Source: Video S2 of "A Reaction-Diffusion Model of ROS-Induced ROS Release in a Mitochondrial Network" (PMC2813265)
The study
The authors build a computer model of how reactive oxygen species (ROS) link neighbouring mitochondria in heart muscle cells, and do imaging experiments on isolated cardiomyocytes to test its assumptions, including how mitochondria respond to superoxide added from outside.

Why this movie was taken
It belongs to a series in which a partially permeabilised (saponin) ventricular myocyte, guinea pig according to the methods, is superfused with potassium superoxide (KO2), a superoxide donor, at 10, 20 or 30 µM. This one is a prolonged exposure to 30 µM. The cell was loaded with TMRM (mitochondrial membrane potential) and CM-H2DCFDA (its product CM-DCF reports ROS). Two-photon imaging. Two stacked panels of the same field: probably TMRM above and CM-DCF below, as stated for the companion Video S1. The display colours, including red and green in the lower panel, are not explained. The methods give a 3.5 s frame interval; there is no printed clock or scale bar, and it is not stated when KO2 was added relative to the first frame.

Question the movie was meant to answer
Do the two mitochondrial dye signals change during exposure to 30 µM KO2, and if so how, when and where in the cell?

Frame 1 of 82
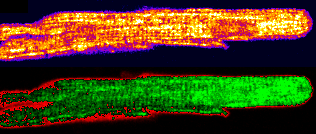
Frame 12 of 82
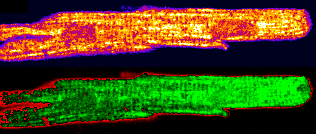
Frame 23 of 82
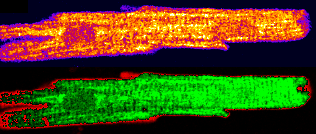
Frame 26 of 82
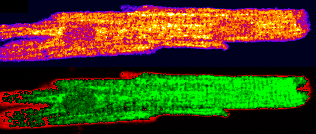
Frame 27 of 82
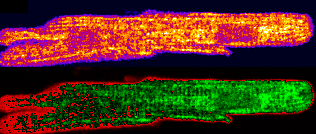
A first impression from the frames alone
Opposite polarity: the end with most oxidised probe keeps its membrane potential, and the end with least loses it. Seen: CM-DCF is highest near the rounded end from frame 1 and its strong zone expands from there up to frame 24. TMRM is instead lost first at the weak-CM-DCF cleft end. A simple reading in which the highest local ROS depolarises first predicts the reverse. Inference: the CM-DCF gradient may report how intact or thick each region is (probe loading and retention) rather than ROS, so low CM-DCF could mark damaged mitochondria. The companion Video S1 reportedly shows the same polarity in almost certainly the same cell.

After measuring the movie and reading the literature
Brightest end of the cell keeps its voltage
In one heart cell given superoxide, the end with the brightest ROS dye keeps its mitochondrial voltage longest and the dim end loses it first; the two dyes fade in the same places, which fits leaking mitochondria losing both dyes, as the authors say, and does not show that oxidised mitochondria are safer.

The tests that would decide the cause are missing: no ratiometric sensor, inert matrix dye, pore inhibitor or second cell. What follows is one cell.

The polarity is real. In the lower panel red is the low half of one CM-DCF scale and green the high half, since red is near maximum where it meets the darkest green. CM-DCF rises from 137 at the cleft end to a partly clipped 235 at the rounded end in frame 1, and the strong zone spreads toward the cleft until about frame 24. At frame 82 TMRM is 5 at the cleft and 57-72 over the rounded third. The rounded tip also dims before frame 27, so early loss is not only at the cleft. Its notch closes at the jump to frame 27, suggesting focus. Joins at 26-27, 47-48 and 67-68 interrupt the series.

Does brighter dye mean safer mitochondria? The movie cannot show it. One axial gradient of dye and one of fragility correlate by necessity. After removing axial position, initial CM-DCF relates to TMRM retention by -0.20, 0.09, -0.34 and 0.39 in four join-free stretches: no stable sign. The local losses of the two dyes do match, 0.69-0.77 after removing position in all four stretches. This fits regions whose membranes fail and lose both dyes, but slow focus drift could add to it.

My first idea of a fixed order, TMRM then CM-DCF, failed in part. TMRM fell more in 158 of 164 blocks in frames 1-26, but in only 71 of 212 and 37 of 214 in the next two stretches. Bleaching, washout or slow leak must therefore contribute to CM-DCF loss. Video S1 has the same polarity but weaker matching, 0.33-0.69, and its outline indicates the same cell, so there is no independent repeat.

The reader's inference is partly supported. Retention fits the late pattern; thickness alone fits poorly, as CM-DCF/TMRM itself rises from 0.95 to about 1.3 along the cell. Uneven loading remains as likely as damage for the starting gradient.

The source paper already calls this permeability transition with loss of both dyes, and Fig 5A at 30 uM shows CM-DCF gone on the left and kept on the right. Its discussion presumes that waves begin where ROS is above threshold, for a different channel and trigger, as does PMC7077512. DCF leaks readily in liver cells (PMC8147027). What remains is a caution about reading this dye, not a new phenomenon.

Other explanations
(1) Uneven loading, esterase activity, or saponin or superfusion access that coincides with the fragile end. For: initial CM-DCF has no consistent link to TMRM retention after removing position: -0.20 (frames 1-26), 0.09 (28-47), -0.34 (50-67), 0.39 (69-82). Against: alone it does not explain matched later loss. 50% as main source of the frame-1 gradient.
(2) Thickness, tilt or focus. For: joins, tip notch. Against: CM-DCF/TMRM rises from 0.95 at the cleft to 1.30-1.35 at the rounded end, frames 1-5, which one shared gain would not give; this ratio uses display units. 10% as main cause, but it can inflate all local correlations.
(3) True ROS gradient with the oxidised end more resistant. For: raw polarity, and the +0.39 partial in frames 69-82 (interval 0.08 to 0.65). Against: -0.34 in frames 50-67 (interval -0.54 to -0.09), the opposite sign; by frames 68-70 the two maps are already 0.99 correlated. 7%.
(4) Locally, higher ROS fails first, hidden by the axial gradient. For: the -0.34 above and -0.30 over the movie. Against: sign not stable. 10%.
(5) Channel bleed-through. For: 0.99 map correlation in frames 68-70. Against: Fig 5A control has bright TMRM with nearly black CM-DCF; in Video S1 CM-DCF rises while TMRM falls. 10% as main cause of late matching.
(6) Red as a separate signal: excluded.
Rivals can act together, so percentages need not sum to 100.

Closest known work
PMC2813265 (source, opened) is nearest: same preparation, dyes and movie; joint loss of TMRM and CM-DCF, called permeability transition. Left as new: only the note that the dim end fails first in this one cell and that this runs against a naive brightness reading.
PMC7077512 (opened, passages): guinea pig myocytes; a critical mass of mitochondria above an oxidative threshold triggers depolarisation. Differs: laser-triggered oscillations, no dye-loss polarity in the passages read.
PMC9852550 (opened, passages): matrix oxidation (GSSG:GSH) coincides with depolarisation in rat heart monolayers after ischaemia; shows the kind of sensor needed. Differs: cell, stress, reversible events.
PMC8147027 (opened, passages): DCF is poorly retained and crosses membranes in liver cells. Differs: cell type, non-chloromethyl dye.
Not in the open collection: PMC384789, PMC2292489, PMC4101632, PMC2193140.

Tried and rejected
Red as a second fluorophore: rejected. Initial CM-DCF as an independent predictor of survival: sign unstable across stretches. A uniform order, TMRM loss before CM-DCF loss, which I first proposed: true in frames 1-26 (158 of 164 blocks), rejected afterwards. Bleed-through by same-frame versus next-frame fine texture: 0.50 versus 0.49, cannot separate it from shared structure. Nuclear regions: not informative. Speeds and lags across joins not given, because missing time is unknown.

